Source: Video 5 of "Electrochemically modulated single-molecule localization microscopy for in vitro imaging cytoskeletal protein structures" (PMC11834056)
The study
The authors test whether a redox-active dye, cresyl violet, can be used for single-molecule localization imaging when an electrode potential is applied. Samples are purified cytoskeletal proteins in vitro (pig brain microtubules, rabbit muscle actin), with no cells.

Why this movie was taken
It is the raw wide-field recording of one long polymerised actin filament on a transparent indium tin oxide (ITO) electrode. Grey level is cresyl violet fluorescence (594 nm laser); the dye's oxidised form is fluorescent and its reduced form is not. Dye (8.64 nM) stains the actin (0.063 mg/mL), but some is also in solution and on the electrode. During filming the potential is swept between 0.0 V and -0.7 V and back at 0.1 V/s, 32 cycles of 14 s each. Single panel, 29.9 x 9.4 µm, 0.2 s per frame; 2240 frames correspond to about 448 s. No clock or scale bar is visible in the frames supplied.

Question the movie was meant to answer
Does the fluorescence of the stained filament change during repeated potential sweeps, and if so how, where and with what timing?

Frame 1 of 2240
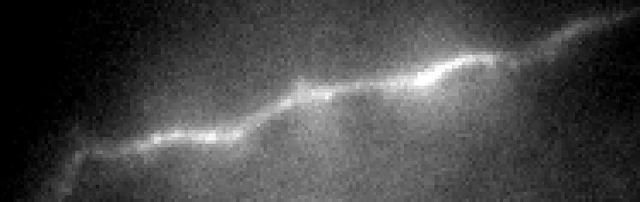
Purified actin monomers have assembled into a long helical polymer, about 7 nm wide in other work, that lies on the ITO electrode with no cell, motors or crosslinking proteins around it. Cresyl violet, a cationic dye that probably associates with actin's acidic surface, makes it visible. The oxidised dye fluoresces; electrons from a sufficiently negative electrode should convert it to the dark reduced form, and the return sweep should restore it. The experiment therefore probes the redox state of the bound dye, with actin as scaffold, rather than actin assembly.

At this first frame much of the bound dye must be oxidised, since the filament shines along nearly its whole visible length, its apparent width set by optical blur. Its staining is uneven: the stretch right of centre is brightest, while both outer portions, which run out of the recorded field and so are not true filament ends, are faint, partly perhaps from uneven illumination. Local dye density, overlapping filaments or height above the electrode could also contribute. At the stated concentrations there is only about one dye per 170 actin subunits, so such continuous signal hints at a bundle, and so do short side spurs at the central kink and the sharp left bend, though one frame cannot prove it. The bends suggest attachment to the surface at several points. The surrounding haze probably combines free or electrode-adsorbed dye with out-of-focus light.

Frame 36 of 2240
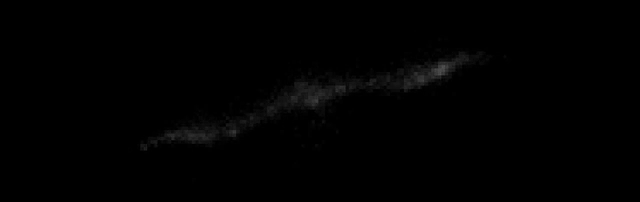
The electrode has probably switched most of the bound cresyl violet into its reduced, dark form. The actin loses about 8% of its light within the first second, before the potential should be negative enough for reduction, so a little bleaching, a light-induced dark state or dye loss is likely then. It holds that level to 3.2 s, dims slightly by 4.0 s, is halved near 4.8 s and is very faint at 7 s. If filming began at 0.0 V, the loss starts near -0.4 V and is half complete near -0.48 V, and this frame falls at the -0.7 V turning point. A plateau followed by a steep drop fits electron transfer better than steady photobleaching, but recovery on the return sweep is the real test.

The surrounding haze fades too, as expected if free or adsorbed dye is also reduced. The central stretch keeps its course, so the actin has not visibly disassembled there, and its residual glow suggests some dye remains oxidised, perhaps because electron transfer to it is slower. The outer portions drop out of view first, but they began dimmest and the black level may hide them, so this does not prove earlier reduction there.

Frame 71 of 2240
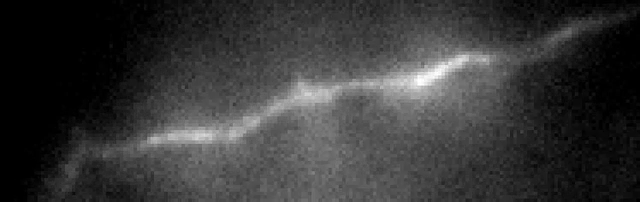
The return sweep has probably reoxidised most of the cresyl violet, making the actin shine again along nearly its whole visible length. This reversal rules out permanent bleaching as the main cause of the earlier loss. The bright stretches and both faint outer portions reappear along the same course, so the filament stayed in place and those portions had only gone dark. Reoxidation of dye still on the actin explains this most simply, though unbinding and rebinding, or direct quenching by the potential, is not excluded. The new plateau is about 7% lower than before the fall, so a small part of the dye was bleached, lost or left reduced.

The filament dims slightly further until about 9.6 s, although the sweep has already turned. It starts to recover by 10.4 s, is half restored near 10.9 s and levels off by 12.8 s. Assuming a 0.0 V start, half recovery comes near -0.31 V, almost 0.2 V later than half loss. That hysteresis suggests slow electron transfer, or slow exchange of dye with the electrode, but a sweep starting about 0.9 s after filming would mimic it. The slow fade into the darkest state and the abrupt rise out of it do not depend on that assumption. The haze returns in step, so dye off the actin apparently responds too.

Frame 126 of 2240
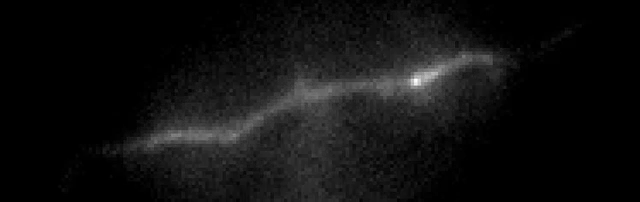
A second sweep has probably reduced most of the bound cresyl violet again and has begun to reoxidise it, so the switching repeats. The actin stays bright to 17.6 s (about -0.37 V, assuming a 0.0 V start), is much dimmer by 19.2 s (-0.53 V), is faintest around 22.4 to 23.2 s, and has partly recovered now, near 25 s (about -0.30 V on the return). It is again dimmer than at similar potentials on the way down, so the hysteresis repeats. The filament keeps its course, and the haze follows its signal.

With most dye dark, compact spots stand out on the actin: one at the outer edge of the left stretch stays visible from the bright phase until about 22.4 s, while others appear just below the central kink near 21.6 s and on the right stretch at 23.2 to 24 s. Another marks the right stretch now, about 1 µm from its predecessor. The brief ones are probably single dyes or small clusters briefly oxidised or newly bound, the sparse emission that localization needs. Dye moving along the filament is not excluded.

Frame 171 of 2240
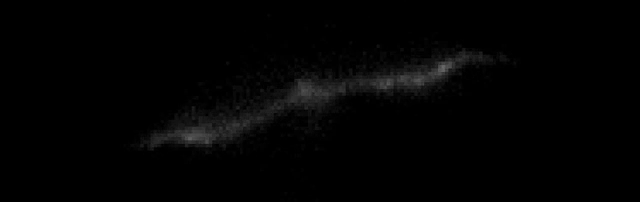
The actin-bound cresyl violet probably finishes reoxidising, then enters a third reduction. The filament regains its full visible length, both faint ends included, by 26.4 s (about -0.16 V on the return, assuming a 0.0 V start). It then stays bright, with at most a slight decline, through the 0.0 V turn at 28 s and down to 31 s (-0.30 V). It is modestly dimmer at 32.4 s (-0.44 V) and very faint now, at 34 s (-0.60 V), so most of the loss takes only 1.6 s. A plateau followed by a steep fall in a similar potential range each time fits a redox threshold far better than cumulative bleaching.

The haze falls with it again. Residual signal clings to the left stretch, the central kink and a spot on the right stretch, perhaps where dye is denser or slower to be reduced. The actin keeps its course. A short fork near the right bend, visible while bright, hints at a second filament or a loose bundle end.

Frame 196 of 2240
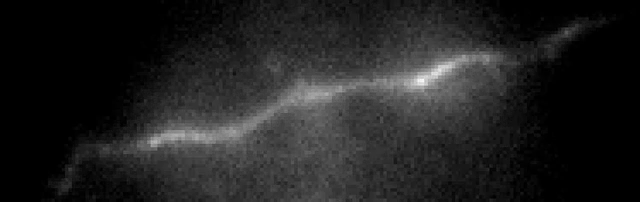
The sweep has probably finished reducing most of the bound cresyl violet, then reoxidised it quickly on the way back. The actin is at its faintest around 36 to 36.8 s, after the -0.7 V turn at about 35 s (assuming a 0.0 V start). It has barely brightened by 37.6 s, is clearly brighter by 38.4 s (about -0.33 V), then jumps to a near-complete course at about 39 s, both outer portions included. The haze returns with it.

Half recovery comes near 38.8 s, after 10.9 and 24.8 s in the first two cycles, so the dye reoxidises at a steady interval of 13.9 s. The hysteresis is therefore unchanged: about 6 s again separate half loss from half recovery.

On the right stretch, two residual spots about 1.2 µm apart keep their places through the dark phase, and one coincides with the brightest point now. This favours dense, fixed staining sites there over dye sliding along the actin.

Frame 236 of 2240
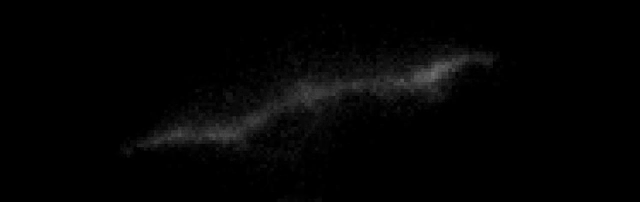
The cresyl violet on the actin has probably completed its reoxidation, held in the bright state, then begun a fourth reduction. The filament gains a little more signal by 40.4 s (about -0.16 V on the return, assuming a 0.0 V start), stays bright through the 0.0 V turn near 42 s and has dimmed only slightly by 45.6 s (-0.40 V). By 47 s (-0.54 V) most of that signal is gone. Half loss comes near 46.3 s, 13.8 s after the last one, so the reduction threshold shows no drift, and the recovered plateau, within a few percent of the last, suggests little dye is lost per cycle.

The haze shrinks to traces and both outer portions drop below the display's black level, while the central actin keeps its course. Dye off the actin may be reduced more completely, but its low starting brightness is enough to explain this.

During the plateau, the brightest point on the right stretch shifts back and forth by about 1 µm. This weakens my earlier case for one fixed, dense site there; several dyes fluctuating or exchanging is also plausible.

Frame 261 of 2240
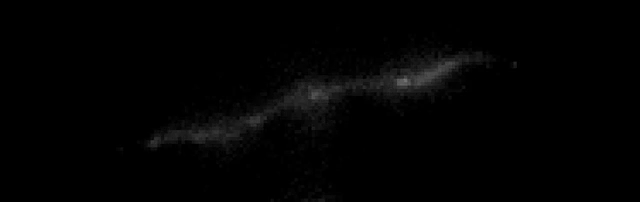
Most of the actin-bound cresyl violet has probably finished its fourth reduction and started to reoxidise. The filament keeps fading after 47 s, through the -0.7 V turn near 48.6 s (assuming a 0.0 V start), to a minimum around 50.4 to 51.2 s (about -0.5 V on the return). It then brightens by 52 s (-0.36 V), with traces of haze reappearing. This matches the timing of the earlier cycles. It now looks about as bright as at -0.6 V on the way down, so more than 0.2 V of hysteresis remains at this dim level, if the assumed start is right.

The central kink and right stretch hold the strongest residual signal, perhaps denser staining or dye farther from the electrode. On recovery a compact spot lights up about 0.9 µm left of the residual one, probably local dye reoxidising or newly binding.

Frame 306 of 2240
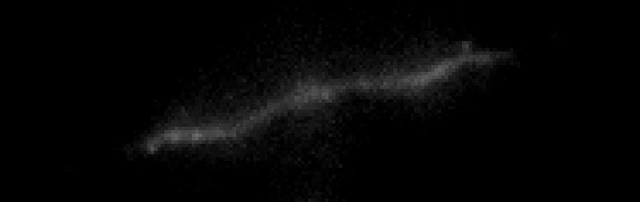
The cresyl violet on the actin has probably completed its fourth reoxidation and entered a fifth reduction. The filament jumps from partial recovery at 52 s to its full visible course, both outer portions included, by 53.6 s (about -0.2 V on the return, assuming a 0.0 V start). It then stays bright through the 0.0 V turn near 55.5 s and down to 59.2 s (-0.37 V). By 61 s (-0.54 V) most signal is gone and only traces of haze remain. Half loss comes near 60.3 s, one 13.9 s cycle after the last, so the reduction threshold shows no drift, and bleaching is still not obvious.

A compact spot beside the right bend, about 0.6 µm off the filament's axis, is clear by 60 s and still visible at 61 s. It is probably dye on the electrode or on a short side strand that remains oxidised or has newly bound. The left stretch now holds relatively more of the residual signal than in the last partly dark state, so the slowest-switching sites do not seem fixed along the actin.

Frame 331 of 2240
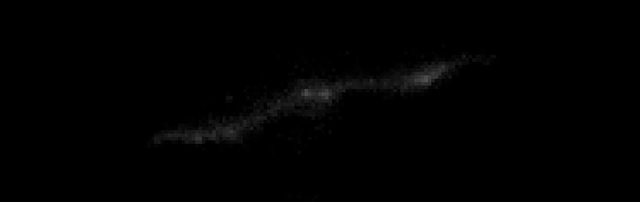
Reduction has probably darkened most of the actin-bound cresyl violet, leaving a few isolated emitters. The filament fades to its faintest near 64.8 s (about -0.46 V on the return, assuming a 0.0 V start), while one compact spot on the outer left stretch far outshines it. The spot appears by 61.6 s, holds its place and nearly its brightness to 64 s, and is gone by 64.8 s. It is probably a single dye or small cluster newly bound or reoxidised on the actin, later reduced, bleached or unbound. Being stationary, and vanishing abruptly, it does not look like dye sliding along the filament. A second spot lights only the right bend at 64 s, while the spot beside that bend disappears by 62.4 s. Two more, about 0.9 µm apart, mark the central kink from about 65 s.

By about 66 s (near -0.4 V) reoxidation has only begun to restore the filament, which is still far dimmer than at the same potential on the way down. The hysteresis therefore persists at its earlier size.

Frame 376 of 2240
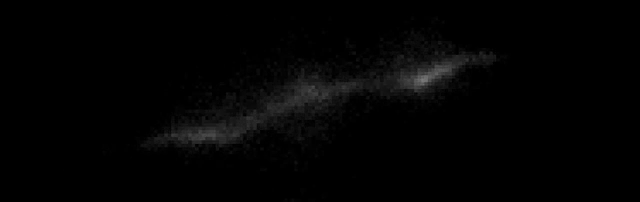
The cresyl violet on the actin has probably completed its fifth reoxidation and begun a sixth reduction. The filament recovers most of its brightness and its full visible course, both outer portions included, by about 67.4 s (about -0.2 V on the return, assuming a 0.0 V start), so the steep rise takes at most 1.6 s. It stays bright through the 0.0 V turn near 69.4 s until at least 72.8 s (-0.34 V). By 73.6 s (-0.42 V) the filament and haze are modestly dimmer, and by 75 s (-0.56 V) most signal is gone and both outer portions are dark. The timing repeats earlier cycles, with no clear bleaching.

The actin is brighter now than it was at 65.6 s on the return, although the potential is more negative, which again fits hysteresis.

One site on the right stretch is bright in most sampled states, dim or bright, with a second peak about 1.2 µm away sometimes outshining it. This partly restores my case for fixed, densely stained sites with fluctuating dyes nearby.

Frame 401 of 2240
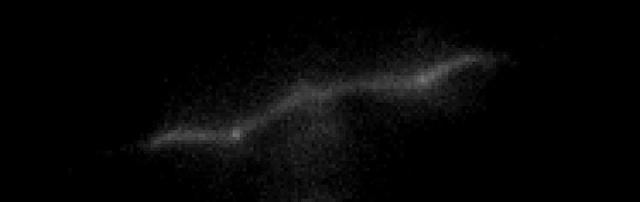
The electrode has probably finished the sixth reduction of the actin-bound cresyl violet and begun reoxidising it. The filament keeps fading through the -0.7 V turn near 76.3 s (assuming a 0.0 V start) and is faintest at 78.4 s (about -0.5 V on the return), which fits continuing reduction while the potential is still strongly negative. It gains a little by 79.2 s (-0.41 V), then brightens steeply along most of its course by 80 s (-0.33 V), with haze returning, notably below the central kink.

Half recovery follows at about 80.4 s, again 13.9 s after the last, so the dye's lag behind the sweep has stayed constant over six cycles.

A compact spot lights the bend in the left stretch at 77.6 and 78.4 s, weakens at 79.2 s and is bright there again now. It is probably one dye or small cluster switching redox state, or successive dyes binding a favoured site.

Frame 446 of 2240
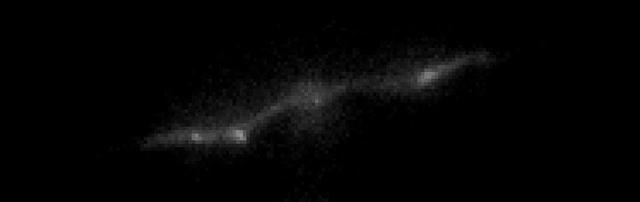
The cresyl violet on the actin has probably completed its sixth reoxidation and entered a seventh reduction. The filament shows its full visible course by 81.6 s (about -0.17 V on the return, assuming a 0.0 V start) and stays bright through the 0.0 V turn near 83.3 s until 86.4 s (-0.31 V). By about 87.6 s (-0.43 V) the filament, both outer portions and haze are clearly dimmer, and by 89 s little haze remains.

Half loss comes near 88.0 s, one 13.9 s cycle after the last, so the reduction threshold still shows no drift. A true cycle of about 13.9 s rather than 14 s, from either the sweep or the frame clock, explains why loss creeps forward against the nominal schedule.

One compact spot on the left stretch lasts from 81.6 to 83.2 s, when most dye should be oxidised, so binding or blinking probably contributes too. It sits where the brightest emitter of the fifth dark phase sat at 61.6 to 64 s, which suggests a site that takes up dye repeatedly. Later spots persist about 1 µm away and at the left bend, supporting that bend as a favoured site.

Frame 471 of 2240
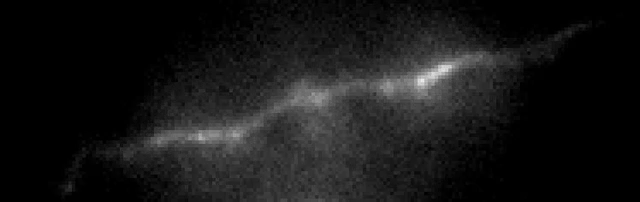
The electrode has probably finished the seventh reduction of the actin-bound cresyl violet and then reoxidised most of it rapidly. The filament fades in small steps past the -0.7 V turn near 90.2 s (assuming a 0.0 V start) and is faintest and patchiest at 92 to 92.8 s (about -0.5 V on the return). By about 94 s it shines along its full visible course, both faint outer portions included, with broad haze restored, so dye off the actin has responded too.

Half recovery comes near 94.2 s, 13.9 s after the last. Loss and recovery keep the same spacing within each cycle, so neither the hysteresis nor the thresholds are changing.

The left-bend spot lasts through 92 s and weakens by 92.8 s, when another lights the right stretch. That second spot lies roughly 0.7 µm from the brightest point now, suggesting several fluctuating dyes there. A short-lived spot on the left stretch near 90.4 s adds to this sparse emission.

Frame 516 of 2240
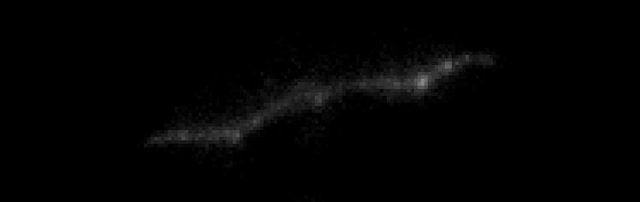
The cresyl violet on the actin has probably completed its seventh reoxidation and begun an eighth reduction. The filament and haze brighten further from 94 to 96 s, so recovery was not quite complete in my last note. Both then stay bright through the 0.0 V turn near 97.2 s (assuming a 0.0 V start) until 100.8 s (about -0.37 V). By 101.6 s (-0.45 V) both are clearly dimmer, and by 103 s (-0.59 V) the outer portions are dark and the haze almost gone. Half loss falls near 102 s, 14.0 s after the last and close to the usual 13.9 s, so reduction starts at the same point in the sweep. The strong plateau still gives no obvious sign of bleaching.

As the dye is reduced, the brightest part of the right stretch resolves into two spots about 1.4 µm apart. Both were local peaks by 100 s, and they keep their places through 103 s, which favours two densely stained or slower-switching sites over sliding dye. The left one coincides with a bright point at 94 s.

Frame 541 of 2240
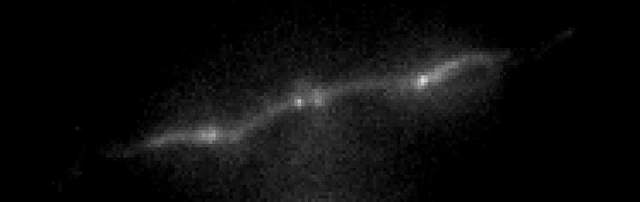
The electrode has probably finished the eighth reduction of the actin-bound cresyl violet, then reoxidised much of it abruptly. The filament loses its haze by 103.8 s and is faintest and most broken up around 105.6 to 106.4 s, about 1.5 to 2 s past the -0.7 V turn (assuming a 0.0 V start). It recovers slightly by 107.2 s, then by 108 s (about -0.31 V) reaches nearly half its bright level along most of its visible course, with broad haze and only traces of the faint outer portions. Half recovery near 108.1 s keeps the 13.9 s rhythm.

The central kink and the left of the two right-stretch sites keep signal through the dark phase, and the latter is brightest again now, supporting denser staining or slower reduction there. A new compact spot just left of the kink, about 0.9 µm from its residual signal, was not evident at 107.2 s, so it is probably newly reoxidised or newly bound dye.

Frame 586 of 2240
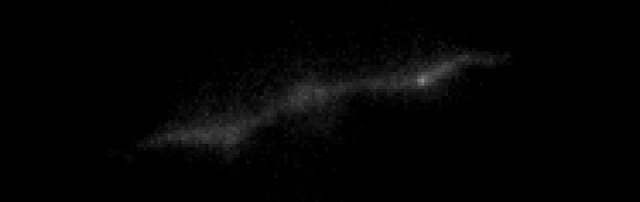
The cresyl violet on the actin has probably finished its eighth reoxidation and entered a ninth reduction. The filament and haze rise to near-plateau by 109.6 s, hold past the 0.0 V turn near 111 s (assuming a 0.0 V start) until 114.4 s, are modestly dimmer at 115.2 s (about -0.42 V), and have lost most signal now, at 117 s. Half loss near 115.8 s repeats the last cycle after 13.9 s, still without obvious bleaching.

The left stretch is broader and more diffuse now, roughly 0.97 µm against 0.75 µm usual at this brightness, with extra light spreading below its bend, while the actin between the kink and the right stretch keeps its usual width. Such a local change argues against defocus. It may be dye or a loose strand briefly beside the filament, since other reductions show no such broadening.

A spot on the kink from 111.2 to 112.8 s appears while most dye should be oxidised, so binding or blinking probably contributes. On the right stretch only the left site stands out now, which weakens my case for two fixed, slow-switching sites.

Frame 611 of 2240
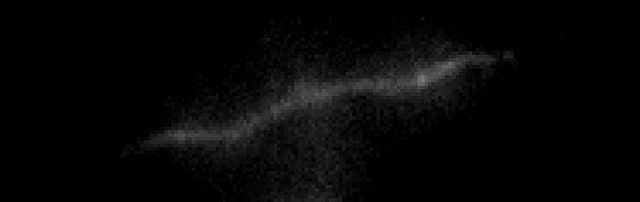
The electrode has probably finished the ninth reduction of the actin-bound cresyl violet, then reoxidised much of it. The filament dims through 118.4 s and is faintest and most broken up at 120 s, about 2 s past the -0.7 V turn (assuming a 0.0 V start). By about 121.6 s (-0.33 V on the return) it shines along most of its visible course with haze below the kink and right stretch, and it continues to brighten steeply. Half recovery near 122 s keeps the 13.9 s interval, so reoxidation has not moved within the cycle.

At equal filament brightness the haze is nearly the same on the way down and on the way up, so dye off the actin and dye on it switch together, within about a frame or two of sampling.

The left right-stretch site stays bright until 118.4 s, fades by 119.2 to 120 s, then returns in place, favouring dense, fixed staining. A compact kink spot at 120 s is probably a few still-oxidised or newly bound dyes.

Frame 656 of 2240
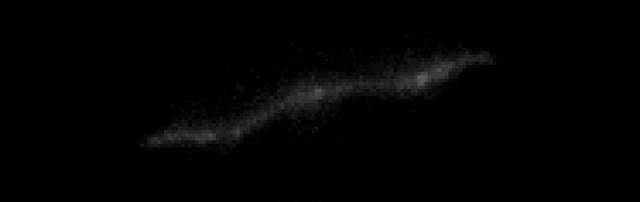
The cresyl violet on the actin has probably completed its ninth reoxidation and begun a tenth reduction. The filament regains its full visible course, both faint outer portions included, by 123.2 s, and stays bright past the 0.0 V turn near 125 s (assuming a 0.0 V start) until 128.8 s (about -0.39 V). It is about half as bright by 129.6 s (-0.47 V) and very faint now, at 131 s. Half loss near 129.6 s again follows the last after about 13.8 s, while the strong plateau, now a few percent brighter than in the second cycle, shows no sign of bleaching.

Haze has nearly vanished now, as it does whenever the filament is this dim, so it again follows the actin rather than leading it.

Compact spots change place along the filament during the plateau, including one at the left-stretch bend at 126.4 s, so dye binding or blinking probably continues while most dye is oxidised. The left right-stretch site persists as signal falls, supporting dense staining there.

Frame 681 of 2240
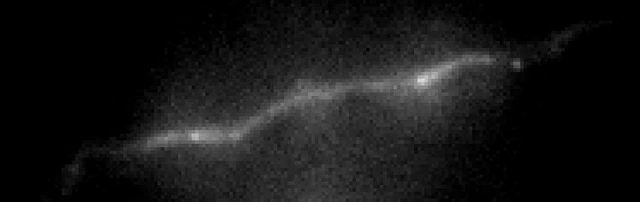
The electrode has probably finished the tenth reduction of the actin-bound cresyl violet, then reoxidised much of it abruptly. The filament fades to its faintest around 133.6 to 134.4 s, about 2 s past the -0.7 V turn (assuming a 0.0 V start). It partly recovers by 135.2 s (about -0.36 V on the return), then shines along its full visible course with broad haze by 136 s (-0.28 V).

Half recovery near 135.9 s comes 13.9 s after the last. Ten cycles have now kept this interval to within about 0.1 s, so electron transfer to the bound dye responds in the same way each time.

The brightest point on the right stretch wanders by under 1 µm, fitting several fluctuating dyes at a dense site. Compact spots on the left stretch, at the right bend and at the fork beyond that bend are probably reoxidised or newly bound dye.

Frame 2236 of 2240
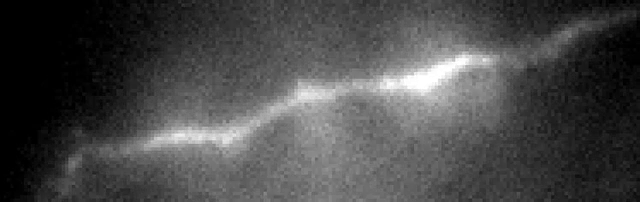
The cresyl violet on the actin is probably back in its oxidised, fluorescent form near the end of the programmed sweeps. The filament is already bright along its visible course at about 441.7 s. Both it and the haze brighten further by 442.4 to 443.2 s, then change little through 447 s, with both faint outer portions visible. Since 136 s the dye has gone dark and recovered in every one of 22 more cycles, each half recovery following the last after 13.87 s. The actin has kept its bends and gained no visible gap, so the protein scaffold apparently survives.

The plateau has brightened gradually, by about 13% on the filament and 20% in the haze since about 139 s, and is back near the level of the first frame. This argues against severe cumulative bleaching. Dye slowly gathering on the electrode and on the actin from solution is a likely cause, though much of the rise under the filament is the haze itself.

At 13.87 s per cycle, this recovery falls at the same phase as all the earlier ones, so neither the threshold nor the speed of reoxidation has visibly changed.

A compact spot on the spur beside the left bend at 443.2 s has faded by 444 s, probably dye briefly bound nearby.

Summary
An assembled actin filament, or possibly a thin bundle, serves as a stationary scaffold for cresyl violet, whose redox state sets its brightness. At negative potential, electrons from the electrode probably reduce the dye to its dark form, and the return sweep reoxidises it. The actin loses about 8% of its light in the first second, holds to 3.2 s, is halved near 4.8 s, is faintest near 9 s, is half restored near 10.9 s and bright by 12.8 s. It goes dark and recovers 32 times, every 13.88 s with a scatter of only about 0.05 s, so thresholds and lag do not drift. The haze switches in step with the filament. The filament keeps its bends to 447 s with no visible gap. The plateau first drops about 15% below frame 1, then climbs back by the end, so severe bleaching is not evident.

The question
The movie clearly answers that fluorescence changes reversibly with a regular period close to the sweep's, along the whole visible filament and in the haze. Frames 1, 36 and 71 show one bright-dark-bright cycle, frames 376 and 541 show falling and recovering states, and the kymograph shows repetition to the end. If filming began at 0.0 V, half loss comes near -0.49 V and half recovery near -0.31 V in every cycle, and the darkest point follows the -0.7 V turn by about 2 s. Mechanism and exact potentials are answered only partly, since no potential trace is shown. The authors' unmodulated recording of another actin sample shows no dark phases, so the potential drives the switching, but dye exchange or direct quenching remains possible. In other work, potential on ITO also switches cyanine dyes reversibly [PMC13110775].

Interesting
1. The bright state recovers slowly, by about 18% on the filament and 25% in the haze from the second cycle to the end, along the whole filament rather than only on the right stretch, where the display saturates. Cresyl violet may keep arriving from solution. I am sure of the rise but unsure of the cause; illumination or focus could drift. Measure unsaturated intensity, then wash out free dye and repeat.

2. Compact spots return to the same places: two sites about 1.2 to 1.4 µm apart on the right stretch, the left bend, the central kink, and one left-stretch site that lit at 61.6 to 64 s and again at 81.6 to 83.2 s. Some arise during the bright plateau. Dense staining or bent actin may offer favoured sites, with binding or blinking adding to redox switching. I am fairly sure of the spots, less of the preference for bends. Map many localizations against curvature, at constant potential and several dye concentrations.

3. The dye fades slowly into the dark state but leaves it abruptly: falling from 50 to 20% takes about 1.6 s, rising from 20 to 50% only 0.6 s. Reduction may have a slow fraction, such as dye farther from the electrode or poorly coupled to it. The 0.2 V hysteresis is less certain, because a 0.9 s delay between filming and sweep would mimic it. Record the potential with each frame and vary the scan rate.

